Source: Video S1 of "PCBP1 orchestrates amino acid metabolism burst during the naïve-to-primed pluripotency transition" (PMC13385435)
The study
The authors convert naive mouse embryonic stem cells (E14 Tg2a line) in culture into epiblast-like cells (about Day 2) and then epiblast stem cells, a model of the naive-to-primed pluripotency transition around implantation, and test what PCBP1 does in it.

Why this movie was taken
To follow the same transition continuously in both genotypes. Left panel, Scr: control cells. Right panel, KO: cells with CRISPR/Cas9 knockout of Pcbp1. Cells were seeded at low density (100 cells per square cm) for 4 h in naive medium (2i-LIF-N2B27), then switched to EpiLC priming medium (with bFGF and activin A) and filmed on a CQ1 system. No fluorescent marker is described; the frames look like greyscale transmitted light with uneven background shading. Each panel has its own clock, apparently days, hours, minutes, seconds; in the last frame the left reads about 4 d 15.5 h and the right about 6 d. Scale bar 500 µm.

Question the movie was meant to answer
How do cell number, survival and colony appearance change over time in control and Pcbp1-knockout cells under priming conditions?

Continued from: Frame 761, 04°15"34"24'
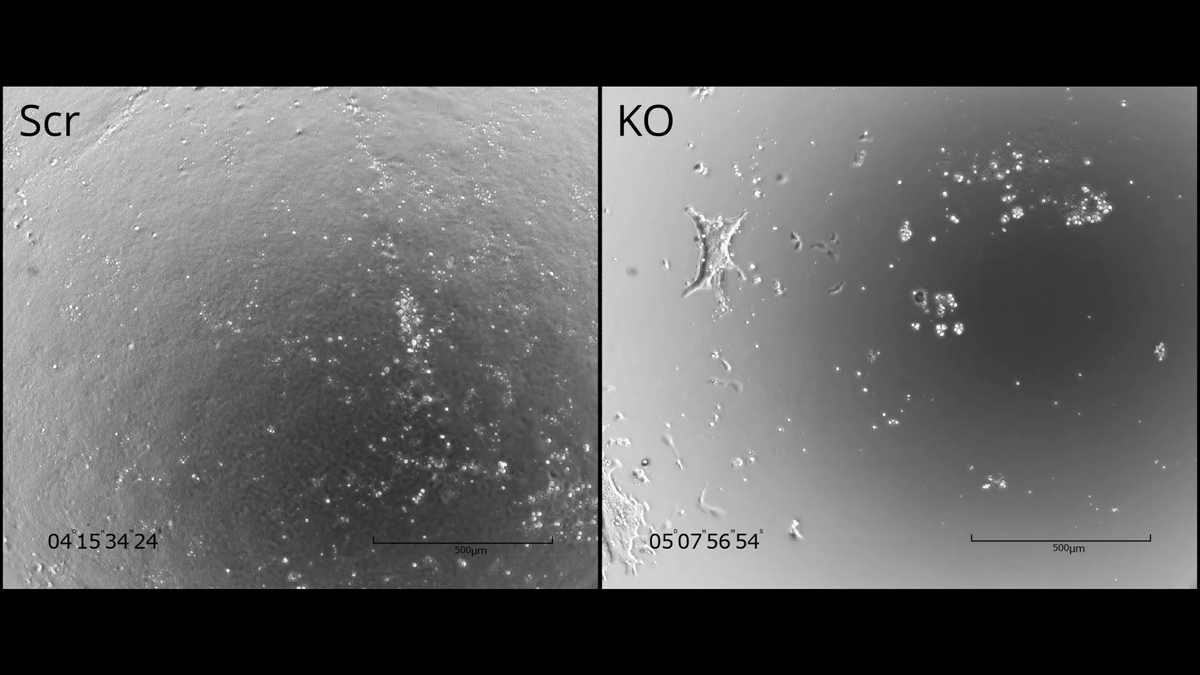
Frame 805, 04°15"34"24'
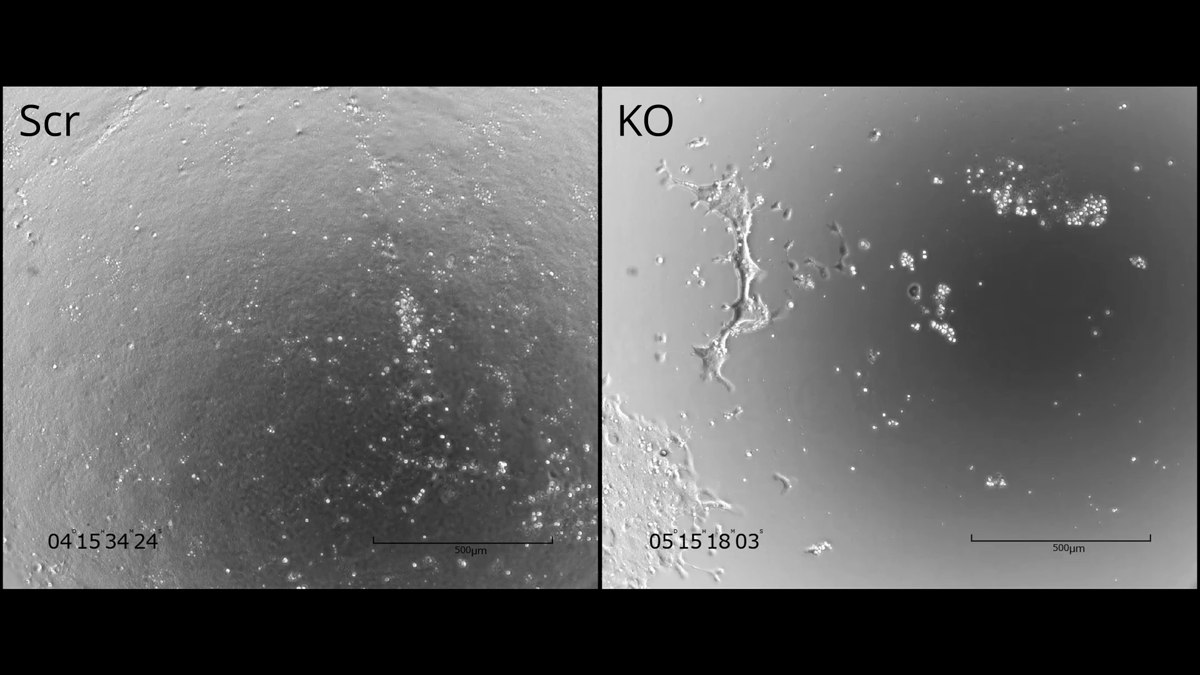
Two anchored knockout clones are now behaving differently: one spreads as a broad front, the other is pulled out into a strand. Over 7.4 h the lower left colony enlarges steadily, its rim advancing roughly 150 to 200 µm into the field behind spindle cells. The whole front moves in while nearby fixed bodies stay put, so division plus outward migration is likely, though its out-of-field part could be supplying cells.

The upper left clone lengthens from about 300 to 600 µm, mostly between 5 d 9 h and 14 h, as its ends fan out in opposite directions and its middle narrows to a smooth cord. Protrusive ends hauling against cohesive, actomyosin-tensed cells would explain this, much as control clones stretched earlier, so contacts bear load without PCBP1. Net growth is unclear. To its right, small cells elongate, shorten and seem to increase, by arrival or division.

Rounded clumps keep regrouping without spreading. The control record remains stopped.

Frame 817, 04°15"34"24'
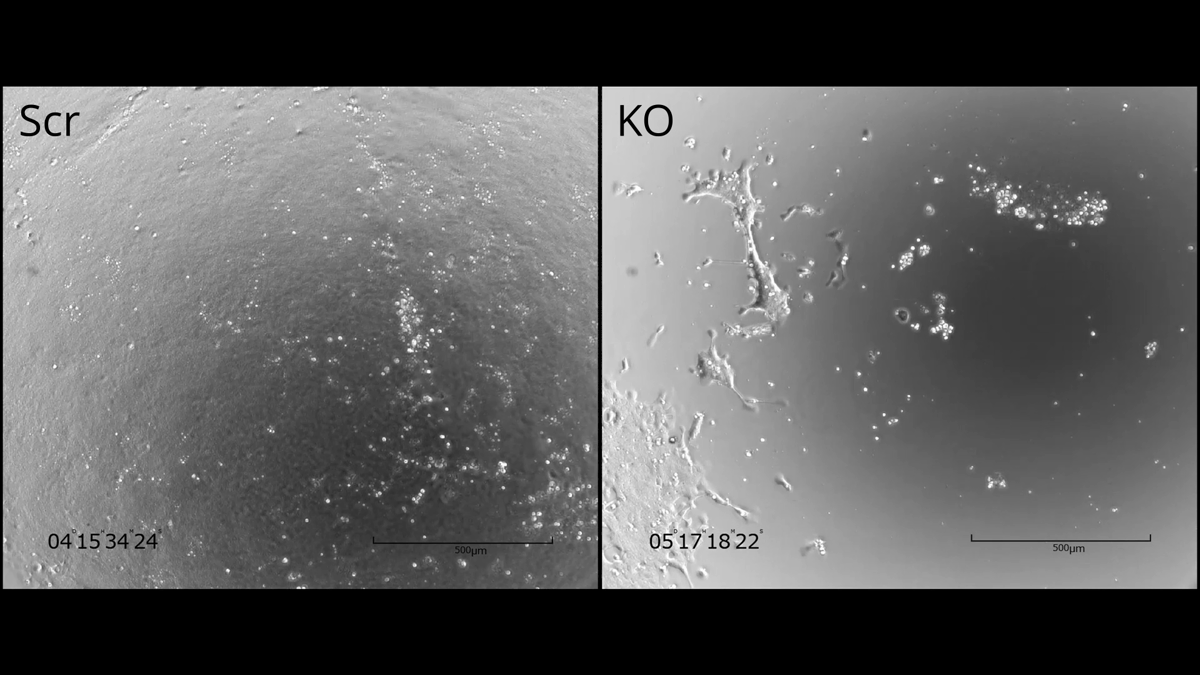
The strand-like knockout clone now pulls itself apart. Its lower neck thins from about 5 d 16 h, only fine threads remain by 16.6 to 17 h, and by 17.3 h the lower end is a separate, spiky clone with a long tail. A flat piece about 130 µm long lies between it and the shortened upper strand. Actomyosin tension exceeding adhesion at the narrow neck explains this best, as when control clones separated. I said its contacts bear load without PCBP1; they do, but only up to a limit. Since both ends stay spread, this is fragmentation rather than death, and not growth.

The lower left colony's rim frays into arms with gaps between them, and its leading arm reaches roughly 50 µm further. A cell outside it rounds up for at least 20 minutes, then elongates again without clear daughters, so mitosis is unproven. Smaller cells left of the detached clone also elongate.

Rounded clumps still shift without spreading, and the control record remains stopped.

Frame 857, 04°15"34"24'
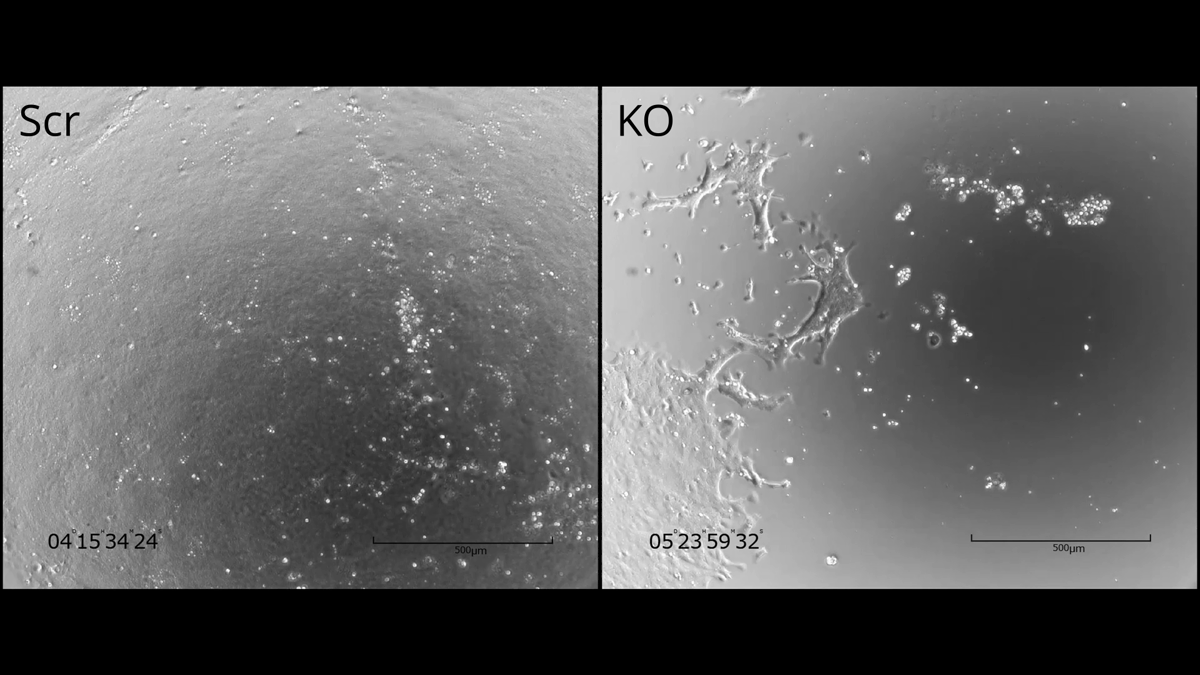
Knockout clones end the movie breaking, spreading and rejoining around an expanding colony. The strand's neck thins and snaps between about 5 d 19.3 h and 20.6 h, leaving the upper part as a star-shaped group. Freed of that pull, the lower part, now joined to the flat piece beside it, fans out to roughly twice its width by 22 to 23 h. That is too fast for division; actin-driven spreading after tension is released fits better. Nearby spindle cells seem to reach its upper edge.

The lower left colony fills the gaps in its frayed rim and advances about 100 µm, meeting the spiky clone that had separated; the fragmentation I described was thus partly reversible. Division probably contributes here, along with migration and cells from outside the field.

Rounded clumps never spread. At 6 d knockout cells still cover only a minor part of the field, whereas controls formed a near-continuous layer by 4.6 d. Net expansion is thus delayed and uneven in these fields, with more apparent loss, but not abolished; the molecular cause stays open.

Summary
Mouse embryonic stem cells leaving 2i-LIF for bFGF and activin normally lose naive identity, flatten and form epithelial-like colonies; no marker confirms those states here. Both genotypes began as about six founders or doublets. Control founders built clones over 100 µm across by about 35 h, scattered cells from about 38 h, and contracted briefly near 48 h, probably after a medium change. Around day 3 their clones broke and remade contacts, then fused, forming a near-continuous layer by 4 d 15.5 h, when their record stops.

Knockout cells attached, moved, spread and probably divided, but their number stalled from about 2 d 19 h, with most cells rounded. Their main groups detached near 96 h, while a few scattered cells held on in the same field. Later, rounded clumps drifted together without spreading. One aggregate, seen afloat at 96 h, came to rest, extended processes from about 4 d 9 h, spread from about 5 d, stretched, broke and partly rejoined. A colony entering from the lower left advanced until 6 d. Division, survival and anchorage together probably set net expansion; actomyosin tension and cell contacts shape it.

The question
The movie answers this partly. Colony appearance and net expansion differ clearly: from similar starts at 0 h, control cells cover roughly 0.1 mm² at 48 h, 0.24 at 2 d 19 h and 0.9 at 3 d 21.7 h, and nearly fill the field at 4 d 15.5 h. Knockout cells, with some debris included, cover about 0.05, 0.09 and 0.11 mm² at the first three times, and about a quarter of the field at 6 d, much of it a colony from outside. Expansion is therefore delayed, not abolished; the stall after 2 d 19 h is the clearest difference. Survival is less clear: knockout groups show more apparent loss, but rounding and detachment are not proof of death, since one floating aggregate re-anchored, and controls carry bright bodies too. One field per genotype, few founders, no rescue and a control ending early prevent firm rates or causal certainty. In the embryo, loss of PCBP1 is lethal around implantation (PMC12481019), which fits a need at this stage without explaining it.

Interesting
First, knockout clones diverge sharply: some stay rounded while others spread late. This could reflect adaptation, compensation by PCBP2, residual PCBP1 from incomplete editing, or chance. The divergence is clear, its cause unknown. Genotype late colonies, stain them for PCBP1 and PCBP2, and test re-expression.

Second, knockout groups detach at the 96 h disturbance while control sheets hold, suggesting weaker anchorage or poorer health. That they detached is secure, because both wells shift equally and scattered knockout cells keep their places. That PCBP1 loss weakens anchorage is less so, because small groups detach easily. Compare size-matched colonies under calibrated flow, with integrin staining and live caspase and viability dyes, and replate the detached cells.

Third, control clones scatter around days 2 to 3, then fuse, with concave rims and rounded bodies collecting along the old seam. Priming may loosen contacts temporarily, then tension and crowding may close gaps and extrude cells. The sequence is clear, the mechanism moderately supported. Image E-cadherin, myosin and caspase reporters with pluripotency markers, and inhibit myosin mildly.

